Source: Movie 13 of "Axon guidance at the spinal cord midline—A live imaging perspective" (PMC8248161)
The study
The authors culture the intact spinal cord of chicken embryos and film individual axons of dI1 commissural neurons, a dorsal interneuron type, at the floor plate, the ventral midline structure that serves as their intermediate target.

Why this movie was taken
It is part of the higher-magnification description of growth cones in unperturbed cords. Embryos were electroporated in ovo at HH17-18, and cords were dissected about a day later (HH22) and embedded ventral side down in agarose. dI1 axons carry membrane-bound (farnesylated) tdTomato driven by the Math1 enhancer, shown inverted, so labelled axons are black on white. Imaging was by spinning disk with a ×40 silicone oil objective, followed by 3D deconvolution. The same recording is shown as a rostro-caudal view (r, rostral, up; c, caudal), a dorso-ventral view (d, dorsal, up; v, ventral) and a 3D representation; these appear to follow one another, so the clock may restart. The printed clock runs from 0.00 to 14.00 h; stacks were probably 15 min apart. Scale bar 20 µm. Black asterisks and arrowheads are the authors' marks.

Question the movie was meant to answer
What do the shape and activity of dI1 growth cones look like over time in the floor plate, seen along different axes?

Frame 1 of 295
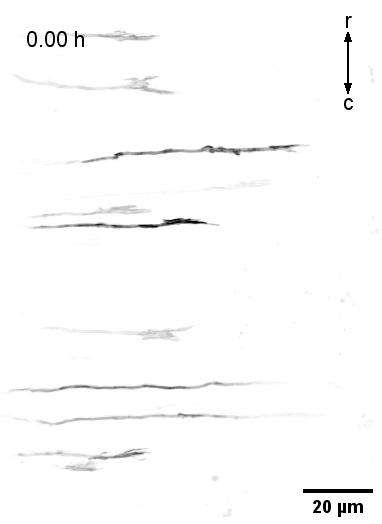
DI1 commissural neurons sit in the dorsal spinal cord and send their axons ventrally to the floor plate, an intermediate target. From other work, floor plate cells attract these axons with cues such as netrin-1 and Shh; contacts between axonal and floor plate adhesion molecules then permit entry, and changing receptors such as Robo make the growth cones sensitive to repellents like Slit, so they leave on the far side and, in chick, turn rostrally. The growth cone is the sensor and motor here: actin-driven filopodia and lamellipodia sample the surroundings while microtubules consolidate the shaft behind. Farnesylated tdTomato coats the membrane, so even fine protrusions can be seen, and the film asks how these shapes change during the crossing.

At the start, about ten sparsely labelled axons are growing across the cord from the same side, nearly parallel and perpendicular to the rostro-caudal axis, so none has visibly turned. They are at different stages: several end in splayed growth cones roughly 10–15 µm long with forked, finger-like protrusions, while others already extend much farther as thin shafts, whose visible ends may lie at the limit of the imaged depth rather than be true tips. Most protrusions point along the direction of travel, suggesting that growth is strongly channelled. Differences in label intensity probably reflect reporter expression or depth, not activity.

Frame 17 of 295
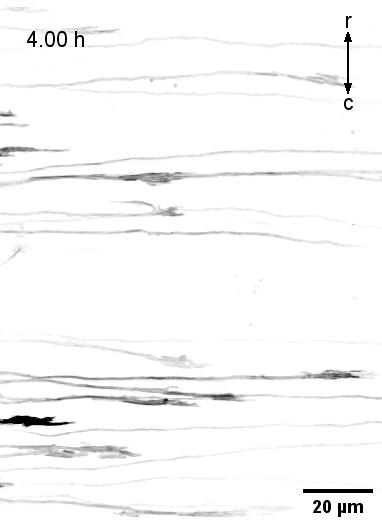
The commissural axons are being channelled straight across the tissue, and later axons arrive beside established ones. Leading growth cones pass beyond the imaged area and leave thin, stable shafts, consistent with microtubule consolidation behind an actin-rich front. Several followers run close to these shafts, which might guide them through adhesion, although this projection cannot prove contact. Most cones average about 20–35 µm/h and the fastest about 50 µm/h, none visibly turning rostrally. The rostral-most cone stalls from 0.25 to 1.25 h while it splays, then jumps about 15 µm in 15 min.

Direction is chosen partly by competition between protrusions, and the arm that is ahead does not always win. One strongly labelled growth cone puts out a caudal lobe at 1.00 h that has shrunk to a spur by 1.50 h, when the front forks again. The rostral arm is ahead at 1.75 h, yet by 2.00 h it has shortened and the caudal arm leads; by 2.25 h a single shaft remains with a slight caudal bend. Another cone forks at 2.75 h, and here the rostral arm wins by about 3.25 h. Probably, microtubules stabilise the favoured branch while the other loses support. At 4.00 h a third growth cone carries a long, curved process pointing backward, so exploration is not strictly forward.

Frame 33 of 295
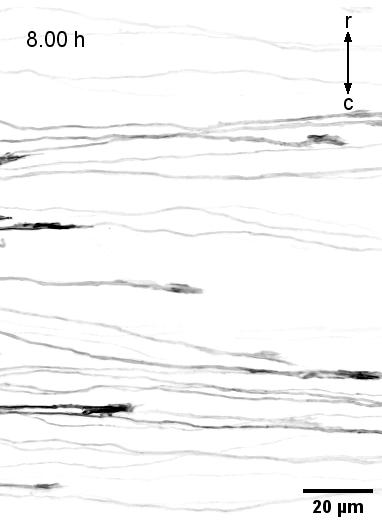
The commissural axons are still crossing straight, and growth cones steer by making protrusions that are soon withdrawn. The backward process seen at 4.00 h has folded into a short hook by 4.25 h, remains as a small spur on the shaft at 4.50 h and is gone by 4.75 h while its cone has advanced, so it was a transient probe, not a reversal. A marked cone forks at 5.00 h and runs on as its caudal arm alone by 5.50 h. A second marked cone forks by 6.00 h; at 6.25 h its rostral arm is roughly 10 µm long and nearly level with the caudal one, but by 6.50 h the caudal arm leads. The losing arm stays in place as a stump at 6.75 h and is gone by 7.00 h. A third forks by 7.25 h and leads with its caudal arm by 8.00 h. Probably, actin-based protrusions collapse unless adhesion and microtubules stabilise them.

Progress is mostly 20–35 µm/h, but one cone slows to roughly 15 µm/h after 7.25 h, perhaps because local cues or adhesion differ. New axons keep arriving; one cone that was compact and wedge-shaped at 7.25 h has splayed by 8.00 h while running close to an earlier shaft. None visibly turns rostrally.

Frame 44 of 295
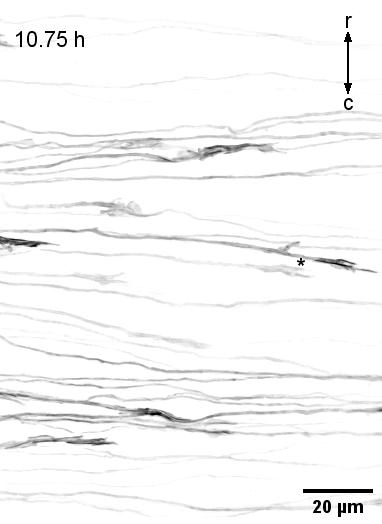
The marked commissural growth cone first opens into a loop and later forks, and only the fork costs it speed. At 8.25 h it is a rounded loop about 10 µm long and 5 µm wide with a paler centre; the loop is closing at 8.50 h and is a slender front by 8.75 h, while the cone averages about 40 µm/h until 9.25 h. Two arms may have passed either side of an obstacle and rejoined: in chick, floor plate basal processes form pillars between which these growth cones pass (PMC7775108), though they are unlabelled here and a flattened cone could look alike.

The cone then opens into several fingers by 9.75 h and drops to about 15 µm/h as it forks into rostral and caudal arms by 10.25 h. By 10.75 h the caudal arm has become a slender leading cone moving at roughly 35 µm/h, and the rostral arm remains as a short side spur. Probably, microtubules and adhesion now support the caudal arm while the spur loses its supply; whether the spur is withdrawn is not yet visible.

A more rostral cone likewise broadens and slows near 9.50 h, then elongates and speeds up. In the caudal group, a late follower angles onto an earlier shaft by 10.75 h, which would fit fasciculation, though overlap in depth could look the same. New cones keep entering, and none turns rostrally.

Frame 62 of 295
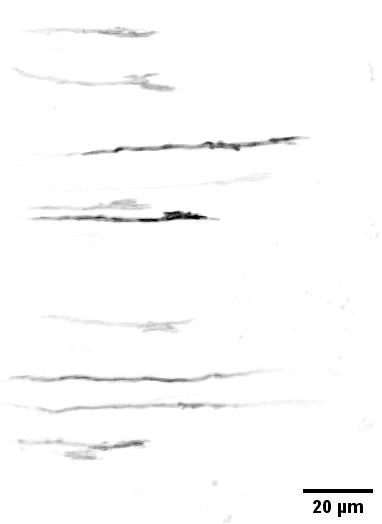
Followers now repeat their predecessors' route. The marked axon has no visible rostral spur by 11.50 h, as expected for a losing branch, and its cone leaves the imaged area. The next marked cone averages about 40 µm/h, splays by 12.50 h, then bends caudally by 13.00 h beside that earlier shaft. Adhesion to the pioneer could steer it, as could a shared local cue.

Growth is not uniformly steady, and two axons appear to fail. The rostral-most newcomer pauses from 11.50 to 12.25 h, then resumes at about 35–40 µm/h and is forked by 13.75 h. In the caudal group, one tip falls back from 11.50 h onward, about 13 µm by 13.00 h, when it is a thin process with a small bulb, and about 23 µm by 13.50 h. A faint cone barely advances after 11.50 h, puts out a caudal side arm at 13.50 h, and by 14.00 h its fingers are replaced by a rounded, hollow-looking bulb 6–7 µm across. Probably, adhesion or microtubule support fails in both; the bulb resembles a collapsed or retracting ending, although its later fate is not seen. None visibly turns rostrally.

The sparse array in the current frame is the recording restarted at 0.00 h, apparently beginning to tilt, so no axons were lost and the altered cone outlines reflect viewpoint, not growth.

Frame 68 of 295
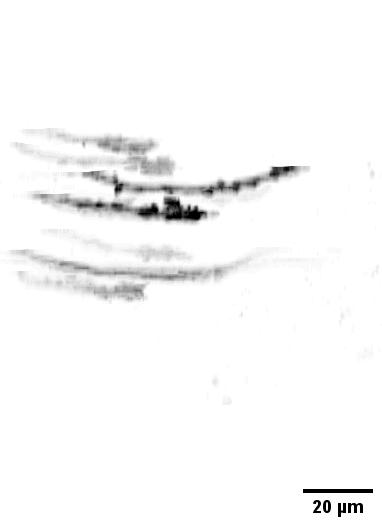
The commissural axons are not growing in this interval: the 0.00 h volume is being tilted, so their convergence is viewpoint and neither bundling nor retraction. The tilt shows that the crossing, straight in the earlier view, is a shallow arc. The strongly labelled long axon and a caudal one appear to dip ventrally, run along the bottom of the curve and rise on the far side. This fits axons following the curved ventral floor plate, probably held there by attraction and adhesion.

The growth cones also have depth. The most strongly labelled one carries an upright lobe several micrometres tall behind its slender tip, so it probably samples dorso-ventrally as well as rostro-caudally, although axial blur exaggerates its height.

The long axon ends abruptly along a flat upper limit, probably where it leaves the imaged stack, so its true tip is probably out of view.

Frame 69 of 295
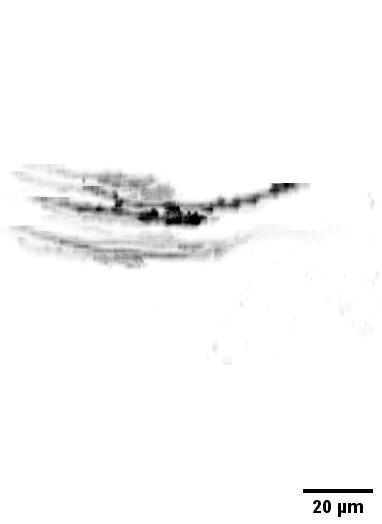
The commissural axons have not grown: every growth cone keeps its position along the crossing path while the same 0.00 h volume tilts further toward the dorso-ventral view. The narrowing gaps therefore say nothing about fasciculation.

Neighbouring axons at different rostro-caudal levels bend through similar shallow arcs, which supports a shared, curved route. They are probably confined near the ventral floor plate by its adhesive surface and attractive cues, although those molecules are not labelled here. The long axon is now more clearly cut off at a similar upper level on both sides, so it probably enters and leaves through the dorsal limit of the imaged stack. The most strongly labelled growth cone keeps its upright lobe and smaller upward projections, consistent with dorso-ventral sampling, but whether these probes are dynamic can be judged only once time runs again.

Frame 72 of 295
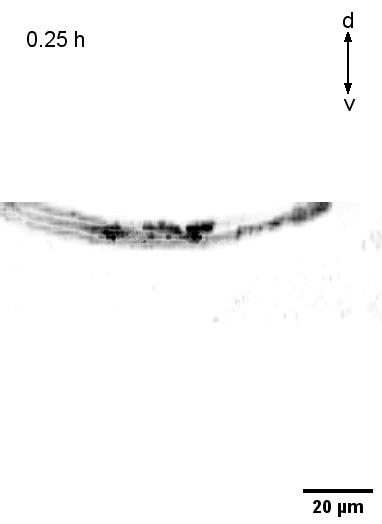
The commissural axons are all held in one thin, curved layer as they cross. Seen directly along the dorso-ventral axis, axons from different rostro-caudal levels collapse into a shared arc whose mid-crossing part is only about 7 µm deep. This supports a common path through the ventral floor plate, probably maintained by adhesion and guidance cues, though the surrounding tissue is unlabelled.

Time has now resumed, and the strongly labelled growth cone appears to reshape within 15 min. Its upright lobe, about 7 µm tall at 0.00 h, is replaced by 0.25 h with a more compact front and a forward-reaching dorsal part. Fast actin remodelling probably produces this change, so dorso-ventral sampling looks dynamic, although cones overlapping along the viewing axis make their identity uncertain.

The whole array sits roughly 3 µm deeper beneath the stack's upper limit, so tissue or stack drift, together with growth, probably explains the long axon's visible end moving outward.

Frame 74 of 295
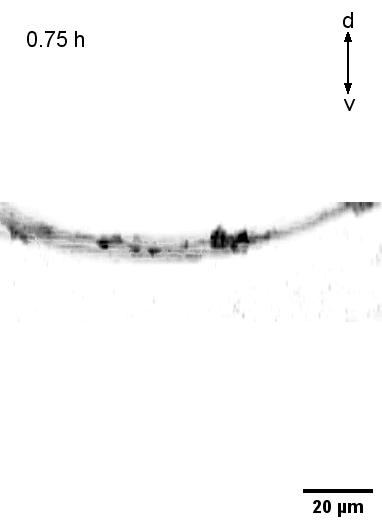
The strongly labelled commissural growth cone keeps crossing and remodels in the dorso-ventral axis. Its leading edge advances about 7 µm by 0.50 h while it is low and elongated, then only about 2 µm by 0.75 h as it forms two peaks, the taller about 7 µm high. Both peaks lie along the one strongly labelled cone seen at this position in the rostro-caudal view at the same time, so they are probably lobes of a single cone. There its body is under 2 µm wide, much like a shaft; here it is typically 6 µm tall against 3–4 µm for a shaft, so blur explains only part of the height. The cone is a thin, upright blade, and slows as actin feeds its lobes instead of forward extension.

Ahead, a thickened end moves outward and a thinner shaft now occupies its former position. That suggests a growth cone advancing along the far side of the arc, with consolidation behind it, although a roughly 4 µm ventral shift of the whole array contributes.

On the near side, newly visible swellings are probably cones entering. The mid-crossing layer stays about 7 µm deep, so sampling has not taken axons out of the shared path.

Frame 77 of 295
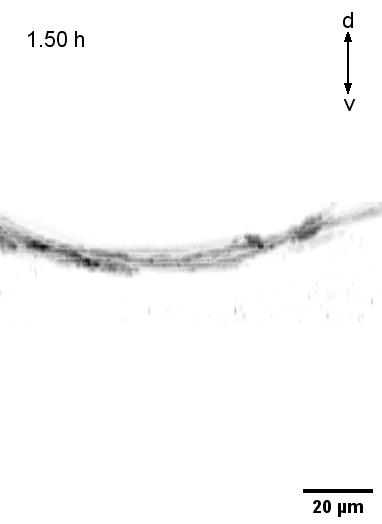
The commissural growth cone sheds a lobe and climbs the far side of the arc. At 1.25 h its two bodies match, in the rostro-caudal view, the caudal side lobe and the leading arm of one strongly labelled cone. By 1.50 h the lobe is probably the swelling with a small spur that stays on the shaft about 16 µm behind the front, which has forked again. The growing separation is therefore one cone leaving a losing lobe behind, not two cones parting. The leader advances at about 30 µm/h and slants upward along its shaft, so it probably follows the curved substrate rather than turning dorsally.

Sampling also goes ventrally: at 1.25 h a spike about 4 µm long projects below the side lobe and is gone by 1.50 h, as expected for an actin-based filopodium that found no lasting support.

A newcomer enters along the ventral margin, its flat, elongated front advancing about 8 µm in the last 15 min. It perhaps grows close to the basal lamina, which is unlabelled. The thickened end farther ahead has left a thin shaft behind, supporting a cone that grew out of view.

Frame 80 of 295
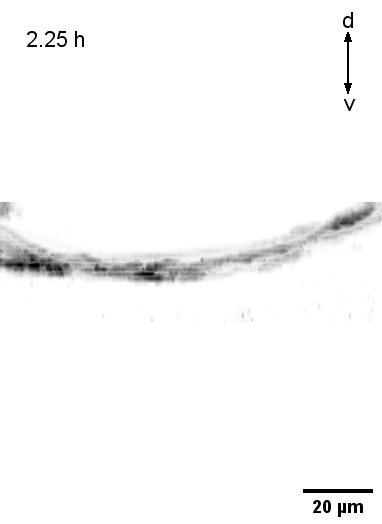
The commissural growth cones advance in file along the curved floor-plate route, and the leader's change of shape here is a change of leading branch. Its front reaches about 10 µm ahead by 1.75 h while its rear stays put; in the rostro-caudal view the front is then the rostral arm of a fork. By 2.00 h that arm has shortened and the caudal arm has swollen, which appears here as a shorter, thicker cone. By 2.25 h the whole body has moved up the far side, averaging 15–20 µm/h. Probably, adhesion and microtubules shift to the caudal arm and draw the body along it. A dorsal lobe over a fainter cone at 1.75 h fades by 2.00 h.

Behind them, the ventral newcomer and at least two others advance at roughly 20–30 µm/h, passing into or toward mid-crossing. A faint dorsal protrusion over this group appears at 1.75 h and is gone by 2.25 h, fitting a probe that found no support.

None leaves the shared layer. A new patch at the dorsal limit on the near side may be another cone entering, or tissue brought into view by the array's continued ventral drift.

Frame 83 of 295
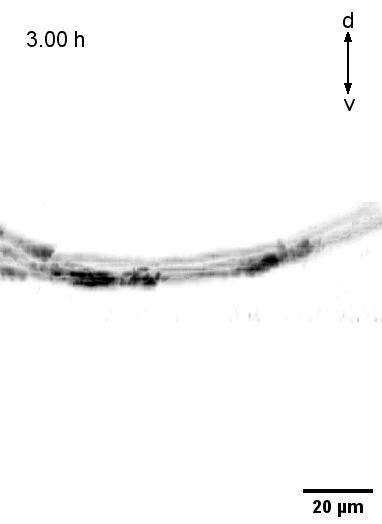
The commissural growth cones keep following one another through the curved floor-plate route, and their pace changes with their shape. The previous leader moves out of view by 2.50 h, leaving thin shafts. The cone group behind it crosses to the far side at about 40 µm/h overall, but slows from roughly 55 to 30 µm/h. A compact front at 2.75 h has become a jagged one with a short upright protrusion by 3.00 h, again fitting a trade-off between exploration and extension.

Meanwhile, the next strongly labelled group speeds up from about 25 to 40 µm/h along the ventral margin. By 3.00 h its front separates from a denser rear. In the rostro-caudal view these are cones of neighbouring axons, so one has outpaced the others rather than stretched ahead of its own body.

A dorsal newcomer reaches about 14 µm into view by 2.75 h, then thickens while barely advancing. The patch noted at 2.25 h was therefore probably this entering cone. It approaches along the layer's dorsal edge, so axons share the arc without all using the same depth.

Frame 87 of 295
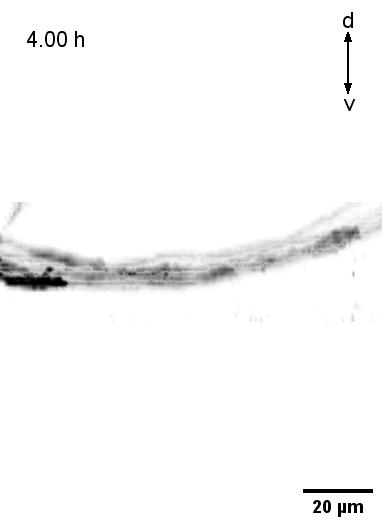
The commissural growth cones explore dorsally with thin filopodia while their bodies stay on the curved route. At 3.25 h, the dorsal newcomer extends a filopodium about 8 µm away from the shared layer, marked by the authors, and it is gone by 3.50 h. The cone meanwhile keeps advancing at about 35 µm/h, judged from the rostro-caudal view, and another cone enters behind it at the same dorsal level by 4.00 h. Probably, actin polymerisation pushed the probe out and it was withdrawn without lasting adhesion, at no visible cost to growth. A second mark points to the far-side cones, where a dorsal protrusion is harder to resolve. Another thin process rises to the stack's limit at 4.00 h, but its parent cone and full length are unclear.

On the far side, the cone group separates: its leader moves out of view and a follower climbs at roughly 30 µm/h. In mid-crossing, an upright front at 3.50 h is gone by 3.75 h, although overlapping cones blur identities. A strongly labelled newcomer enters by 3.75 h along the ventral margin and advances 10–12 µm in 15 min, already appearing to bear a short dorsal knob. Fast extension and dorsal sampling can therefore coexist, so the trade-off noted earlier is not strict.

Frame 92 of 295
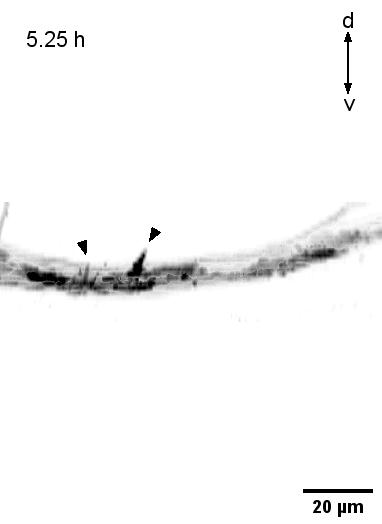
The commissural growth cones now probe dorsally with two kinds of protrusion, fine filopodia and a stouter projection that lasts longer. At 4.25 h three fine filopodia, marked by the authors, rise from cones in mid-crossing and on the far side, and they are not visible by 4.50 h.

The strongly labelled ventral newcomer averages about 30 µm/h, pausing briefly near 4.75 h, when another cone lies level with it at a second depth. By 5.00 h a process about 7 µm tall rises dorsally, and it is still there at 5.25 h, thicker and in nearly the same place. In the rostro-caudal view that place holds a compact knob on the newcomer's rear, while its front is already about 17 µm ahead, so the projection probably belongs to this axon and does not hold its front back. Probably, bundled actin and brief adhesion keep it standing. Behind it, another cone carries a comb of fine spikes at 5.00 and 5.25 h, while a far-side group keeps climbing at about 40 µm/h.

The structure at the dorsal limit on the near side spreads into a fan of fine protrusions at 4.25 h, probably an entering growth cone. By 4.75 h a smooth, thin process remains there, persisting past an hour, so it is probably an axon shaft rather than a filopodium.

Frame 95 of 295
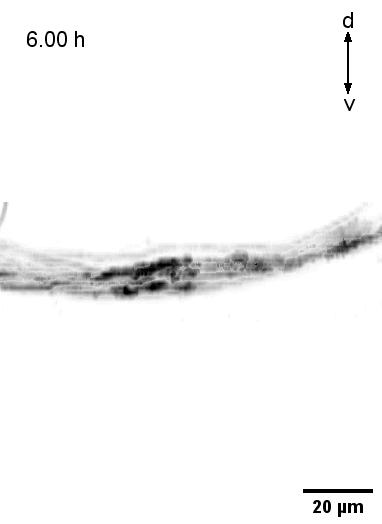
The commissural growth cone leaves its stout dorsal projection behind and then loses it, so even this longer-lived probe did not redirect growth. The projection keeps its position on the arc as it thins by 5.50 h, is a faint spike about 5 µm tall at 5.75 h, and is gone by 6.00 h. In the rostro-caudal view a small spur stands at the same place on the shaft at 5.75 h, while the cone's front is already nearly 40 µm ahead and has been advancing at about 40 µm/h; the lighter strand lengthening ahead of the projection is probably that front. Brief adhesion or bundled actin may have held the projection after support moved forward with the cone.

The comb of spikes on the cone behind is largely lost by 5.50 h. The strongly labelled group then advances through mid-crossing, its rear averaging about 20 µm/h, leaving thin shafts. By 6.00 h it occupies separate dorsal and ventral levels, and the rostro-caudal view shows several cones here, so these are probably different cones travelling at different depths. On the far side, a faint marked protrusion at 5.50 h fades as the cones there keep climbing.

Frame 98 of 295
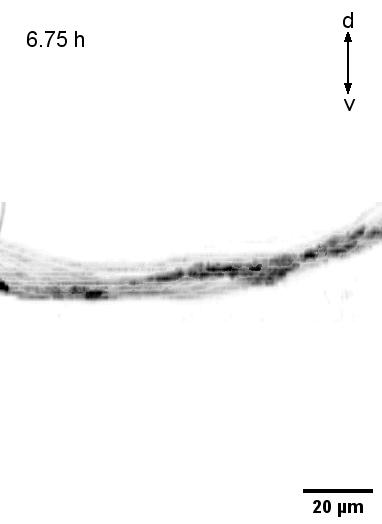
The commissural growth cones continue along the arc after another brief dorsal probe. At 6.25 h a filopodium about 4–5 µm long, marked by the authors, rises from the strongly labelled mid-crossing group, whose front has advanced only 3–4 µm. The filopodium is gone by 6.50 h as the front moves on about 10 µm. The group's blunt dorsal lobes then flatten by 6.75 h into a long, slender profile. Probably, actin is first used for upright protrusions and then mainly for forward extension, although cones overlapping in this view could mimic the change.

The separate ventral level seen at 6.00 h largely disappears by 6.50 h, perhaps because those cones moved ahead into the group's lower front; their thin shafts remain. Far-side cones climb at roughly 30 µm/h.

A newcomer visible by 6.25 h follows the ventral margin at about 40–50 µm/h, and another strongly labelled one appears behind it by 6.75 h. Repeated use of this margin fits a persistent permissive substrate, older axons, or both.

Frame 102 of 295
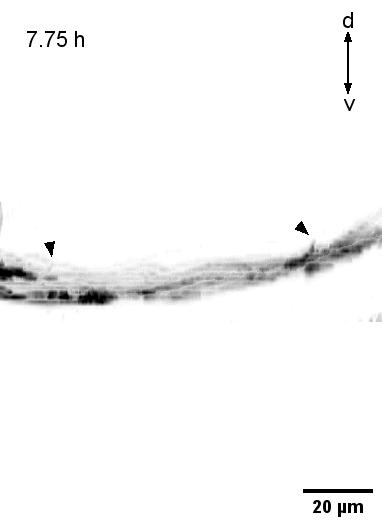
The commissural growth cones keep refilling the ventral route, while another enters at a more dorsal level and probes upward. The strongly labelled cone first seen at 6.75 h advances along the ventral margin at about 35 µm/h until 7.50 h, when it has a tall rear and a flatter front. By 7.75 h the rear has stayed put and lost height, while the front has thickened, become jagged and slowed to roughly 15 µm/h. Probably, membrane and cytoskeleton shift into the front as the rear consolidates into shaft, although two cones overlapping could look alike. The newcomer ahead also slows, from nearly 50 to about 20 µm/h, as it nears mid-crossing.

The dorsal entrant appears by 7.50 h, and by 7.75 h a faint filopodium about 5 µm long, marked by the authors, rises near its tip. A second marked spike rises from the cones climbing the far side. Dorsal probing therefore occurs both on entry and after mid-crossing, so it is probably a general growth cone behaviour rather than a response to one site.

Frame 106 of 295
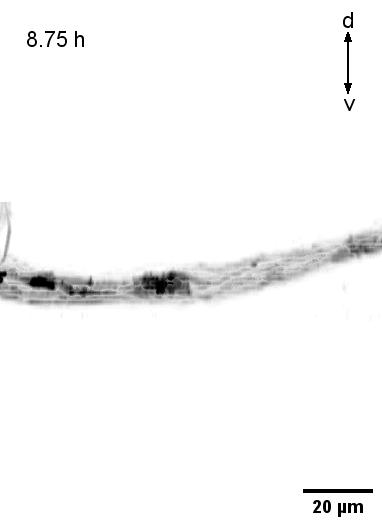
The commissural growth cones converge on mid-crossing while extending their longest dorsal probes so far, and these are again withdrawn. The dorsal entrant advances at about 40 µm/h along its own level until 8.25 h, when it nearly catches up with the more ventral cones. By 8.75 h they appear as one group about 7 µm tall, probably cones side by side at different rostro-caudal levels rather than one fused or enlarged cone.

Behind it, another cone carries a slanted filopodium about 10 µm long at 8.50 h, gone by 8.75 h, while its body barely advances. On the far side, a marked protrusion grows between 8.00 and 8.50 h to roughly 10 µm, then disappears. It lasts longer than most fine filopodia, perhaps through bundled actin or brief adhesion, yet redirects no visible growth.

The persistent thin process at the near side now visibly descends into the layer, supporting the view that it is an axon shaft.

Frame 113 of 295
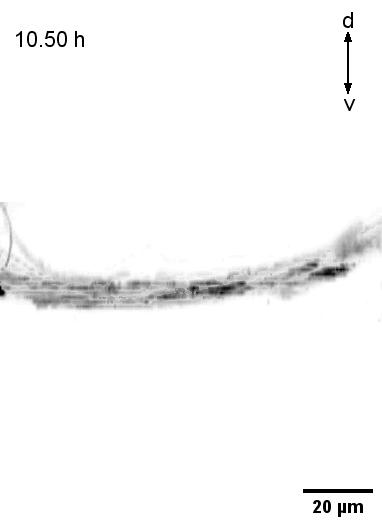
The commissural growth cones that converged in mid-crossing now spread out along the far side, slowing while they probe and speeding up as they become slender. Their shared front jumps about 14 µm by 9.00 h, when a slanted filopodium roughly 5 µm long rises behind it. By 9.25 h the group carries an upright lobe instead and slows to about 25 µm/h, and by 9.50 h it occupies two depths.

A paler cone is climbing ahead by 10.00 h, which supports several cones rather than one enlarged cone. The darker one left behind is jagged at 10.00 h and forked by 10.25 h, advancing at about 15 µm/h, then becomes slender and exceeds 40 µm/h by 10.50 h. The same fork, with rostral and caudal arms, is seen at this position in the rostro-caudal view, so the split is real and its arms differ in depth as well. Probably, actin and adhesion shift from competing protrusions to one supported front. A follower likewise loses a tall front as it accelerates.

On the near side, faint strands join the steep thin process, probably more axons descending into the layer.

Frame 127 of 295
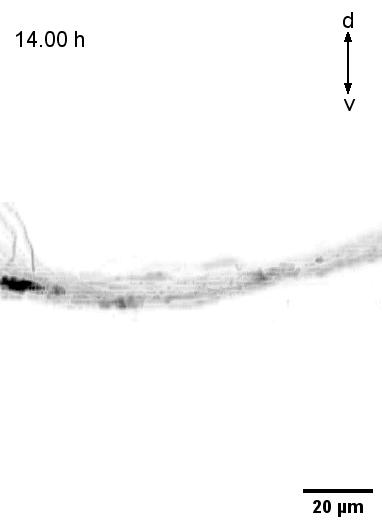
The commissural growth cones keep arriving and probing while their axons fill a somewhat deeper layer. Through mid-crossing the band is now about 9–10 µm deep, against 6–7 µm at first, much of the gain having come by about 5 h. It reaches 12–13 µm only where faint strands arch above the earlier route after 12.25 h. Later axons probably stack on earlier ones, although passing cones and the array's slow tilt, with some 20 µm of ventral sinking over the film, could contribute.

One strongly labelled cone runs along the ventral margin at about 50 µm/h until 11.75 h, long and flat. It then thickens and slows to about 30 µm/h as it climbs the far side, again fitting slower advance with a broader front.

Dorsal probes accompany pauses. A far-side cone carries a filopodium 4–5 µm long at 11.50 h that is still there at 11.75 h, while in the rostro-caudal view it splays and its tip stalls; by 12.00 h the probe is gone and the cone has moved on. On the near side, marked filopodia at 11.50 and 12.00 h rise from the rostral-most newcomer during its pause. Others, at 10.75, 11.25 and 12.75 h, are absent when next seen, as is a ventral lobe present at 13.50 h.

Further steep strands on the near side support more axons descending into the layer. Another strong cone is entering as this view ends.

